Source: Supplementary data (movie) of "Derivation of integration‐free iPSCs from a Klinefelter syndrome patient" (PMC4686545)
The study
The authors take testicular fibroblasts from a patient with Klinefelter syndrome (47, XXY), transduce them with Sendai viral vectors encoding OCT4, SOX2, KLF4 and C-MYC to make human induced pluripotent stem (iPS) cells, and test the pluripotency of these cells in vitro and in vivo.

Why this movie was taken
It belongs to the test of directed differentiation in vitro. The patient-derived iPS cells were grown without feeder cells on thin-layer Matrigel and incubated successively in three commercial cardiac-induction media (PSdif-Cardio A, B and C); the paper reports on these cultures after 14 days, but the exact day of this recording is not given. It is a single-panel colour view that appears to be transmitted light, with no fluorescent marker described, inside a black border. There is no untreated control in the view. No clock or scale bar is visible in the frames supplied; frame interval, magnification and playback speed are not stated. Many frames in the file are repeats.

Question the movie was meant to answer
What do the cells look like, and how do they behave over time, after culture in the cardiac-induction media?

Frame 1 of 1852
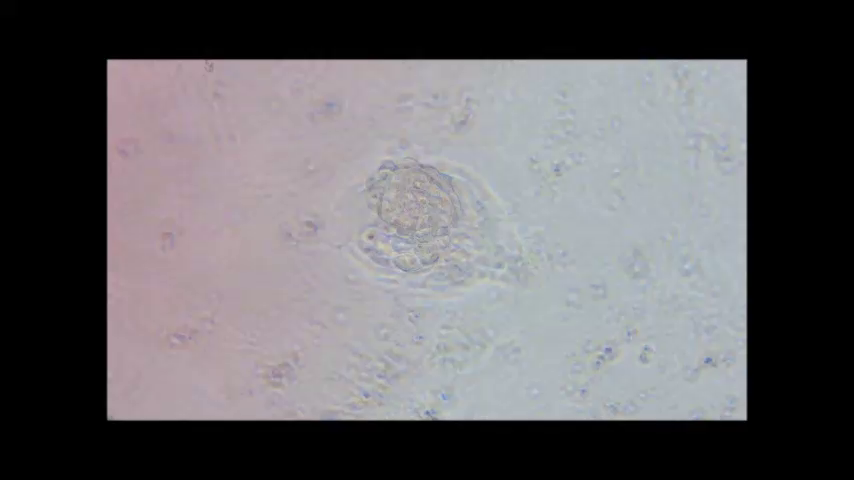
Patient-derived XXY iPS cells have clumped here into a compact, multilayered aggregate after exposure to cardiac-induction media, and the question is whether such cells now behave like heart muscle. In other human pluripotent cultures, staged cardiac signals, usually Wnt activation followed by Wnt inhibition, steer cells through mesoderm to cardiac progenitors and then cardiomyocytes; the commercial media probably exploit similar steps. Young cardiomyocytes normally fire spontaneously: membrane depolarisation opens calcium channels, the sarcoplasmic reticulum adds more calcium, and sarcomeres shorten. Gap junctions spread the excitation and adhesive junctions transmit the force, so a coupled cluster beats as a unit. Rhythmic shortening would therefore be the functional readout, and would suggest that the extra X chromosome does not block this fate.

In this frame the cells of the dense, rounded core overlap so tightly that single outlines are hard to follow, while rounder cells bulge from its rim and lower side. A thinner skirt around them probably consists of spread cells or matrix anchoring the cluster to the Matrigel. The surrounding substrate is sparsely occupied by small, refractile bodies, perhaps dying cells or fragments that did not survive induction. Without a marker, shape alone cannot establish cardiac identity, and one still frame cannot show whether the cluster contracts.

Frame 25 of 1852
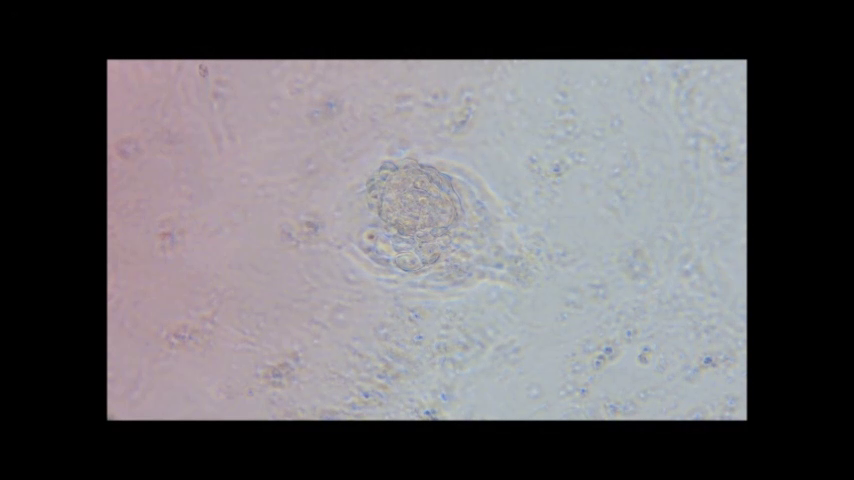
The aggregate beats once in this interval, the first sign that its cells are contractile. It is at rest for the first few frames, then within about eight frames the core, the left-rim cells and the rounded cells beneath them are pulled together toward the core's far side, the rim pressing in until the gap between it and the core narrows. The displacement peaks near frames 13 to 17, at about 3% of the core's width, and by frame 25 roughly nine tenths of it has been recovered. The tapered tail that runs from the skirt onto the Matrigel moves the opposite way, toward the core, while bodies on the Matrigel stay put, so the tissue is shortening rather than the stage sliding.

A fast pull followed by full elastic recoil fits cardiomyocyte excitation: depolarisation, a calcium rise that shortens sarcomeres, then calcium removal while stretched neighbours and matrix restore the shape. That mechanism is inferred, since the movie reports neither calcium nor voltage, and one twitch cannot yet show rhythm. Part of the sharpening of cell borders comes from the video image settling and should not be read as cells reorganising.

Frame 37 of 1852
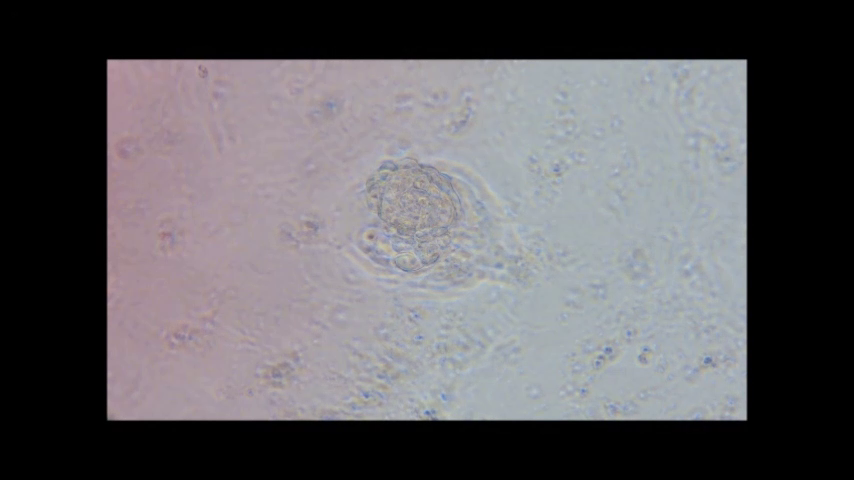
The cluster completes its relaxation and rests. Over the first few frames the core creeps back through the last small part of its recoil; after that the core's margin, the rounded cells below it and the cell with the dark inclusion keep their spacing, and the skirt and tail are not drawn inward. The slight darkening of the whole view reflects exposure or illumination rather than cell activity.

The slow tail after a fast recoil is what an elastic, viscous tissue would show once active force has gone: if these are cardiomyocytes, cytosolic calcium has been cleared and neighbours and matrix are settling back. No second twitch follows at once, so the first was a single discrete event and not part of a fused, sustained contraction.

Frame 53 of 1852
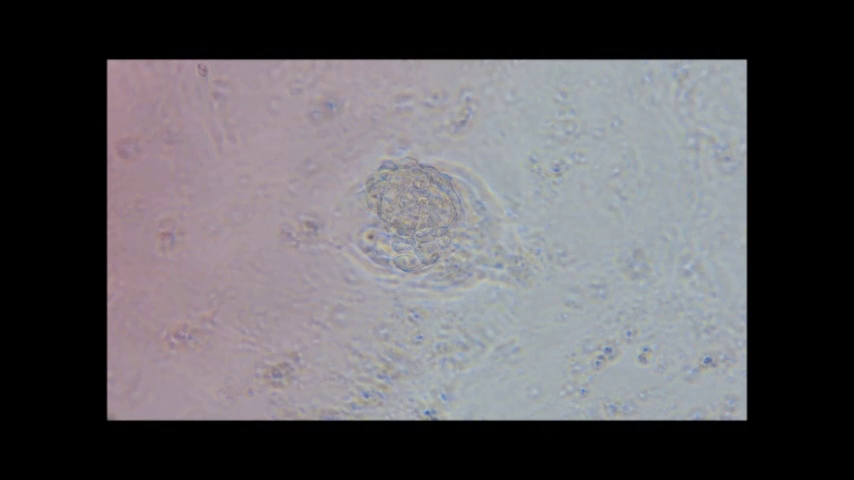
The aggregate remains in its relaxed phase, with no contraction over this interval. The core keeps its margin, the rounded cells below it, including the one with the dark inclusion, keep their spacing, and the skirt is not drawn inward. The cell-poor background darkens again, which is illumination.

The pause now reaches about 40 frames after the peak of the first beat, while that beat lasted only about 20, so the tissue spends more time relaxed than shortened. If the movie plays at an ordinary video rate, the pause exceeds one second. That is unremarkable for immature cardiomyocytes: single human iPS-derived cells have been recorded at 12 to 66 beats per minute, with relaxed phases from about 0.4 to 4 seconds (PMC3984432). During such a pause the membrane is probably drifting back toward threshold with sarcomeres relaxed. Cardiac identity is still unproven.

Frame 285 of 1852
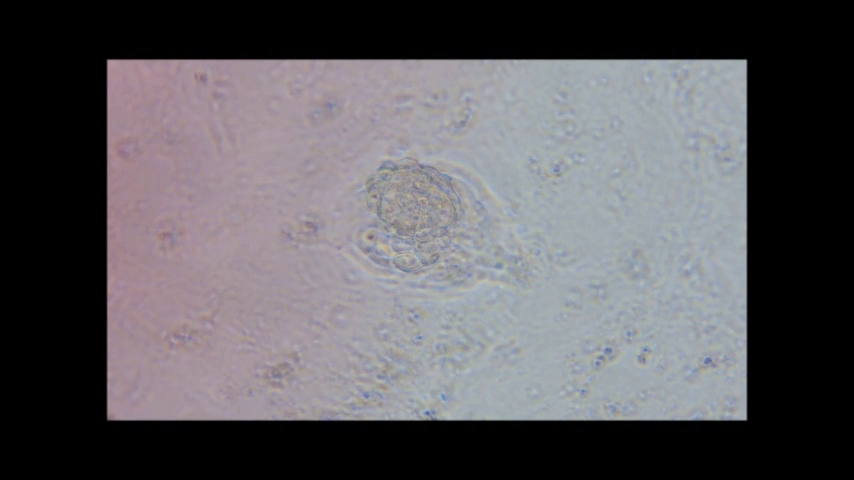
The aggregate is beating repeatedly: it contracts and fully recoils four times here, near frames 73, 149, 193 and 233, and is at rest by the end. Each beat has the same form. The left-rim cells and core are pulled inward together, the rounded cells below follow at about two thirds of the core's excursion, the inclusion-bearing cell at about a third, and the tail on the opposite side is drawn back toward the core. Everything then returns to the starting arrangement, so there is no lasting spreading, compaction or cell loss.

The near-identical size of the beats, despite unequal pauses, suggests an all-or-none trigger that activates the contractile cells together, as an action potential shared through gap junctions would. The gaps run about 60, 76, 44 and 40 frames, so the pacemaker drive is irregular. Spontaneous firing of immature cardiomyocytes is the likeliest source, though no electrical or calcium signal is shown.

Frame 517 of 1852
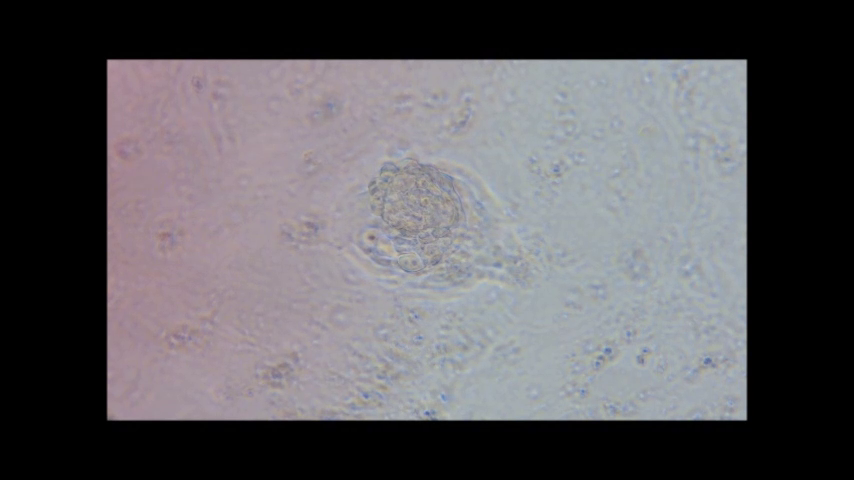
The aggregate completes three more beats, near frames 329, 397 and 453, and is close to the peak of a fourth now. The core and the rounded cells beneath it are displaced together: the left margin has moved inward, the right margin outward by less than half as much, and the lower cells have shifted with them, changing how they press on one another. The cluster therefore shortens by about 2% across its width as well as being carried sideways, and the tail beyond its right side is pulled toward it. Bodies on the Matrigel hold still.

Movement converging from both sides puts the point of convergence in or near the right half of the cluster, where contractile cells or the firmest anchorage probably lie; the rest may be towed. The first beat of this interval follows the longest pause so far, about 96 frames after the last one, and the next gaps are about 68, 56 and 68. Irregular spontaneous pacing fits this, but without a cardiac marker or calcium signal other contractile cells remain possible.

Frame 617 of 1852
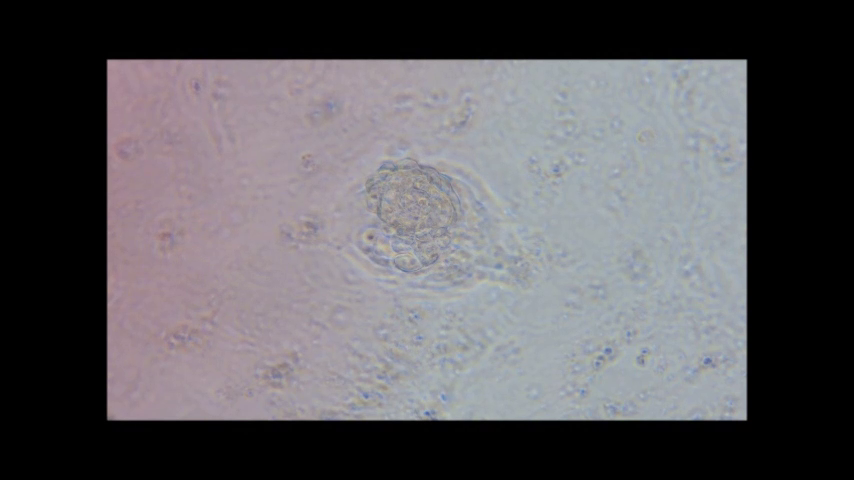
The aggregate recoils from the beat in progress, contracts once more near frame 569, recoils again and rests to the end. The two beats peak about 48 frames apart. Recoil is nearly complete within about 12 frames of each peak, and as the core springs back the left-rim cells separate from it and become easy to see. The inclusion-bearing cell is not independent: it is tugged in the same direction at each beat, about a third as far as the core, while bodies on the Matrigel stay put.

Returning each time to the same two shapes fits an elastic cycle: probably calcium-triggered sarcomere shortening, then relaxation as calcium is removed, with stretched adhesions and neighbours restoring the shape. The graded motion, largest in the core and rim and smaller in the lower and inclusion-bearing cells, suggests force passing outward through cell contacts to cells that are passive or more firmly anchored. Ten beats have now been seen, with gaps from about 40 to 96 frames, so the beating is repeated but not evenly paced. Cardiac identity still needs a marker.

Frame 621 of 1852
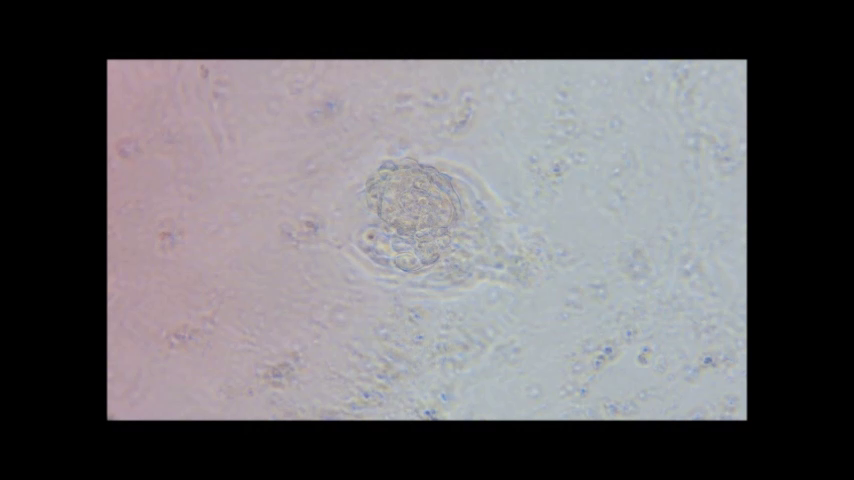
The aggregate stays relaxed over these four frames, with no new twitch. The core, the left-rim cells, the rounded cells below and the inclusion-bearing cell keep their resting arrangement. The whole view brightens at once, with no matching tissue movement, so this is not a cell response.

Loose bodies in the medium jump at the same moment, one of them back to the area it occupied at the start of the movie, another disappears, and the brightness returns to its opening value. Drift cannot do that in four frames, so this is a join, and probably the point where the recording starts again. If so, what has been recorded once is a stretch of about 617 frames with ten beats, and any beats after this point must be checked against those before counting them as new. The length of the present rest cannot be used to estimate rate.

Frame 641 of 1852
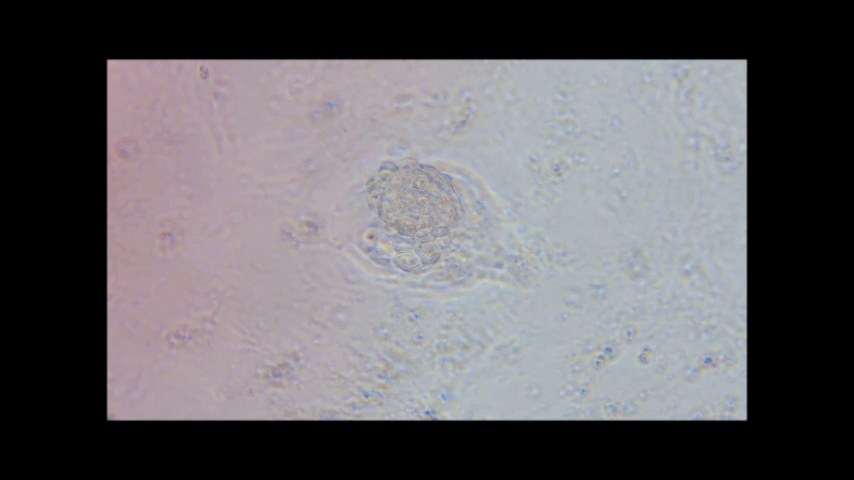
The aggregate contracts and recoils. It is at rest just after the brightening, is pulled to its displaced shape by frame 629, peaks near frame 633, and has recovered roughly nine tenths of the excursion by frame 641. At the peak the core and left-rim cells are carried inward together, the rounded cells beneath the core crowd differently, and the lowest cell shifts away from the inclusion-bearing cell, which moves the same way but less. The bodies attached to the Matrigel stay put, so the tissue itself is deforming.

The shape is not held: rise and recoil together take about 18 frames, which suits a calcium transient that is cleared promptly and argues against a sustained contracture. The beat comes about as long after the brightening as the first beat came after the start of the movie, which supports a replay, so it is probably that same beat and not an additional one.

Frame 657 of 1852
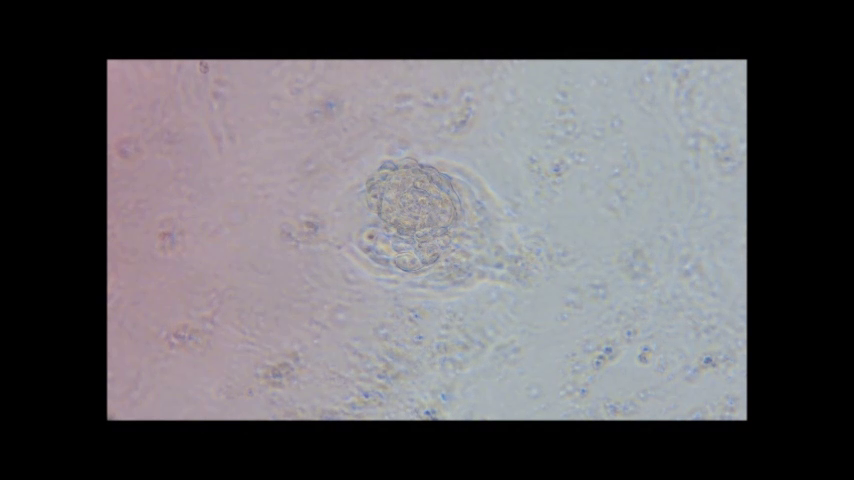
The aggregate finishes relaxing and comes to rest. The core creeps back through the last small part of its recoil by about frame 649, after which its margin, the lower rounded cells, the inclusion-bearing cell and the skirt hold their places. The slight rearrangement where the core meets its lower neighbours is the end of that recoil, not a new event. A loose body far from the cluster keeps moving while attached bodies stay put, so this is real elapsed time within the recording.

A quick recoil with a slow tail fits active force ending first, probably as calcium is removed, and passive tissue then settling viscously. The same tail followed the first beat of the movie.

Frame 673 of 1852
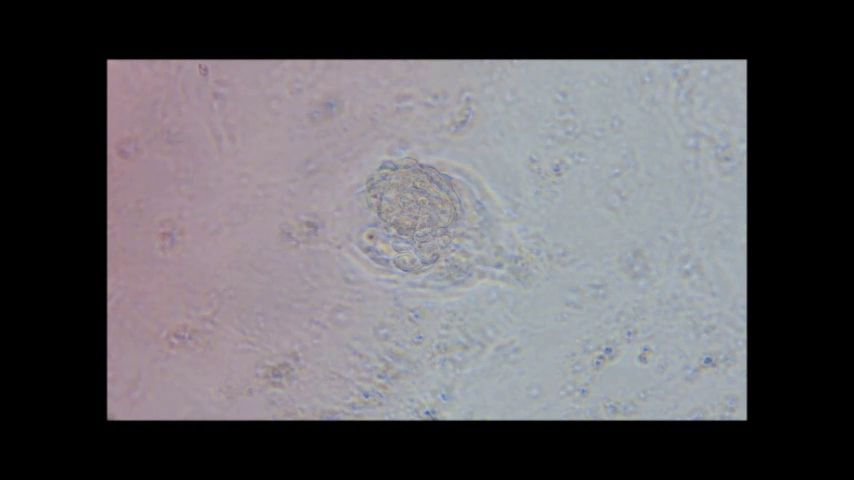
The aggregate stays relaxed, with no twitch or recoil over this interval. The core keeps its margin against the lower rounded cells, the left-rim cells stay distinct beside it, the inclusion-bearing cell stays at the edge of the skirt, and the skirt itself is not drawn inward. Cell borders look softer at the end, but neighbouring cells do not shift with them, so this is image flicker.

The arrangement is the same one the cells return to after every beat, which identifies it as rest. If these are cardiomyocytes, cytosolic calcium is low, sarcomeres are relaxed, and the cells are between spontaneous depolarisations.

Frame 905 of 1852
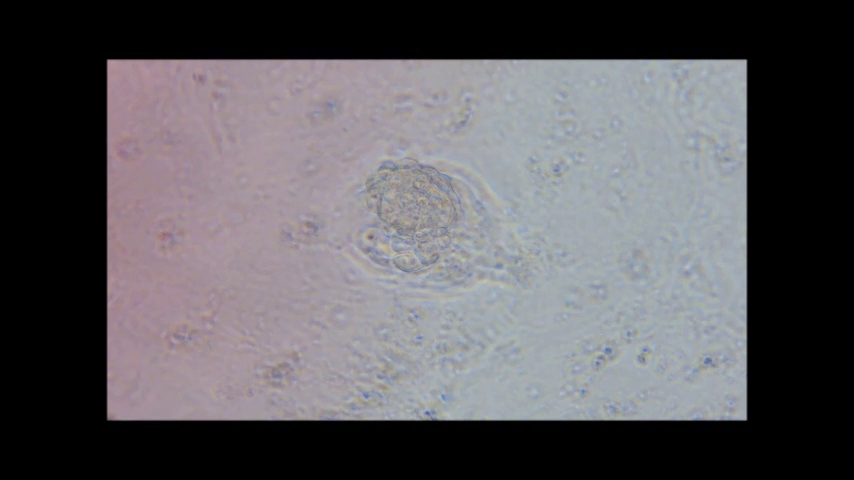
The aggregate contracts and recoils four times over this interval, near frames 693, 765, 809 and 849, and is at rest at the end. In each beat the core and left-rim cells are pulled inward, the rounded cells below follow and press on one another differently, and the tail on the far side is drawn toward the core. In the resting shape the left-rim cells stand clear of the core again, with the rest of the cluster back where it began.

The beats are alike in size and each is followed by full recoil, as expected if one trigger activates coupled contractile cells each time. Their gaps, about 72, 44 and 40 frames, repeat the pattern of the four beats between frames 53 and 285, displaced by about 617 frames. That match supports the replay suspected at the join, so these are probably the same four beats, and they add no new evidence about rate or cardiac identity.

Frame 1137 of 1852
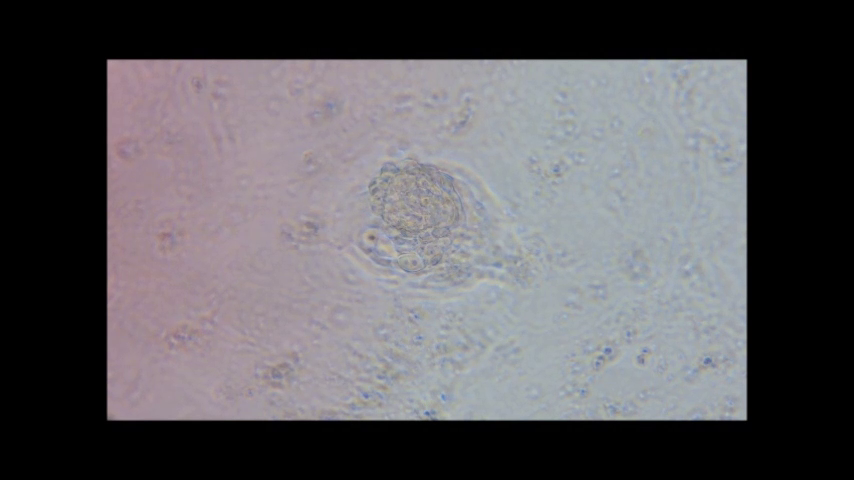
The aggregate beats three more times, near frames 945, 1013 and 1069, and is at the peak of another contraction now. Each time the core and left-rim cells move inward together, the rim slightly farther than the core so that the gap between them closes, and the rounded cells beneath are carried along. The lowest cell is drawn away from the inclusion-bearing cell, which follows about half as far. Between beats all of them spring back and the rim stands clear again, so the exposed-rim shape is rest.

Brief displacement with full recoil fits cardiomyocyte-like excitation and calcium-driven sarcomere shortening, with elastic neighbours and matrix restoring the shape. The gaps of about 68, 56 and 68 frames are uneven, like those seen earlier. The sequence matches frames 285 to 517 in order, spacing and shape, so it is probably the same stretch replayed, and cardiac identity still needs a marker.

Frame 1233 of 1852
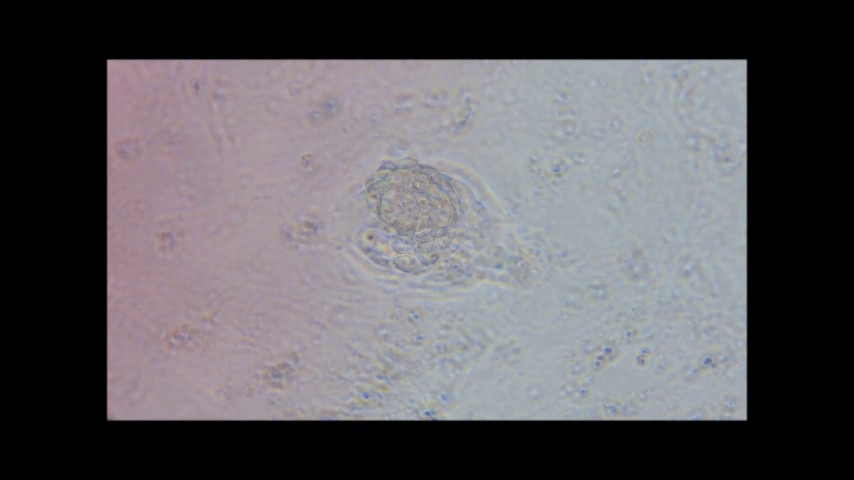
The aggregate recoils, contracts once more and recoils again. From the displaced state at frame 1137 the core relaxes by about frame 1149 and the left-rim cells separate from it. Near frame 1185 the core is displaced again and the lowest rounded cell is drawn away from the inclusion-bearing cell; by about frame 1197 all have recovered, and rest holds to the end. The inclusion-bearing cell is tugged along weakly and bodies on the Matrigel stay put, so the force arises within the cluster.

A beat lasting under 20 frames between longer rests fits calcium-triggered sarcomere shortening followed by calcium removal and elastic recoil. No further beat comes in the 48 frames after this one, although the gap before it was also about 48, so the pacing is not fixed. Spontaneous irregular firing is probable, but these beats match those near frames 521 and 569 and are probably replays.

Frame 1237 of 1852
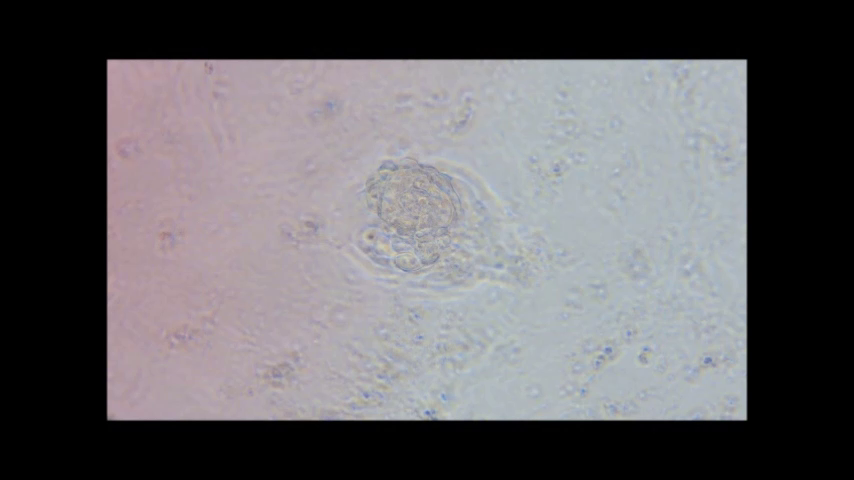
The aggregate is still relaxed and makes no twitch here. The left-rim cells remain exposed, and the core, lower cells, inclusion-bearing cell and skirt keep their places. Several loose bodies in the medium jump or vanish as the view brightens, too abruptly for gentle drift, while attached bodies shift by less than a thousandth of the field. This is a second join in the recording, like the one at frames 617 to 621.

The two breaks lie a third of the file apart, and between them the cluster repeated all ten beats of the first stretch with the same spacing. The movie is therefore almost certainly one short recording shown three times. Repeated shortening and elastic recoil within one pass still support cardiomyocyte-like contraction, but the sample is ten beats from one cluster, and cardiac identity remains unproven.

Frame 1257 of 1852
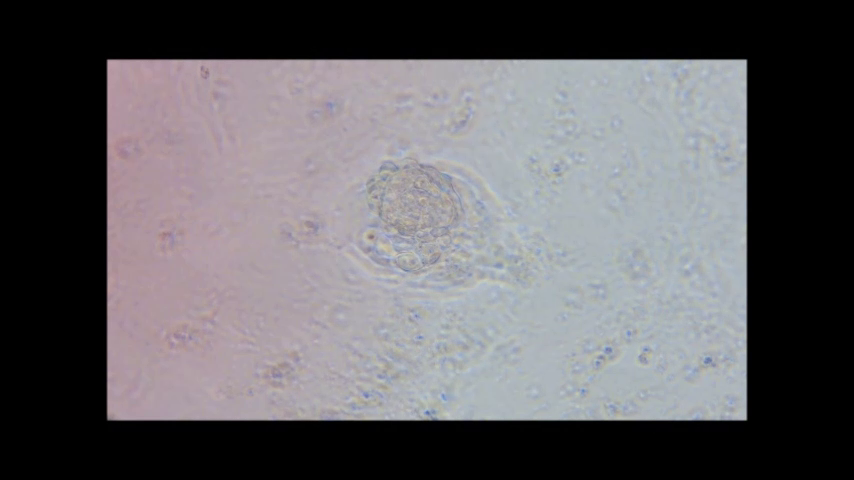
The aggregate contracts and is most of the way through its recoil by the end. It is unchanged at first; by frame 1245 the core and left-rim cells have been pulled inward together and the rounded cells beneath have shifted with them. The peak falls near frame 1249, and by frame 1257 about four fifths of the displacement has been recovered. The inclusion-bearing cell follows weakly and attached bodies stay put, so the force arises inside the cluster.

A fast onset and prompt recoil fit coordinated, calcium-triggered sarcomere shortening ended by calcium removal, with no sign of a sustained hold. The beat follows the break at the same delay as those near frames 13 and 633, so it is probably the same event shown a third time.

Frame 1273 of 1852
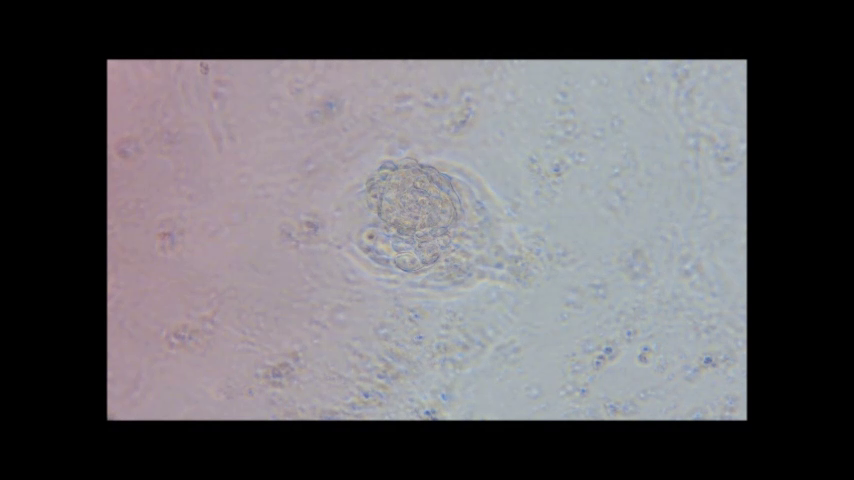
The aggregate completes its relaxation and rests. The core and lower cells creep back through the last part of the recoil by about frame 1265, which accounts for the small rearrangement among the lower cells; after that the core, rim, inclusion-bearing cell and skirt keep their places. If these are cardiomyocytes, calcium has been cleared and the sarcomeres are relaxed, while elastic contacts finish restoring the shape.

A loose body drifts in the medium while attached bodies stay fixed, so time is advancing through this quiet phase. The same slow end to relaxation was seen at frames 641 to 657, and the stretch is probably a replay, so it adds no independent evidence about beat rate or cardiac identity.

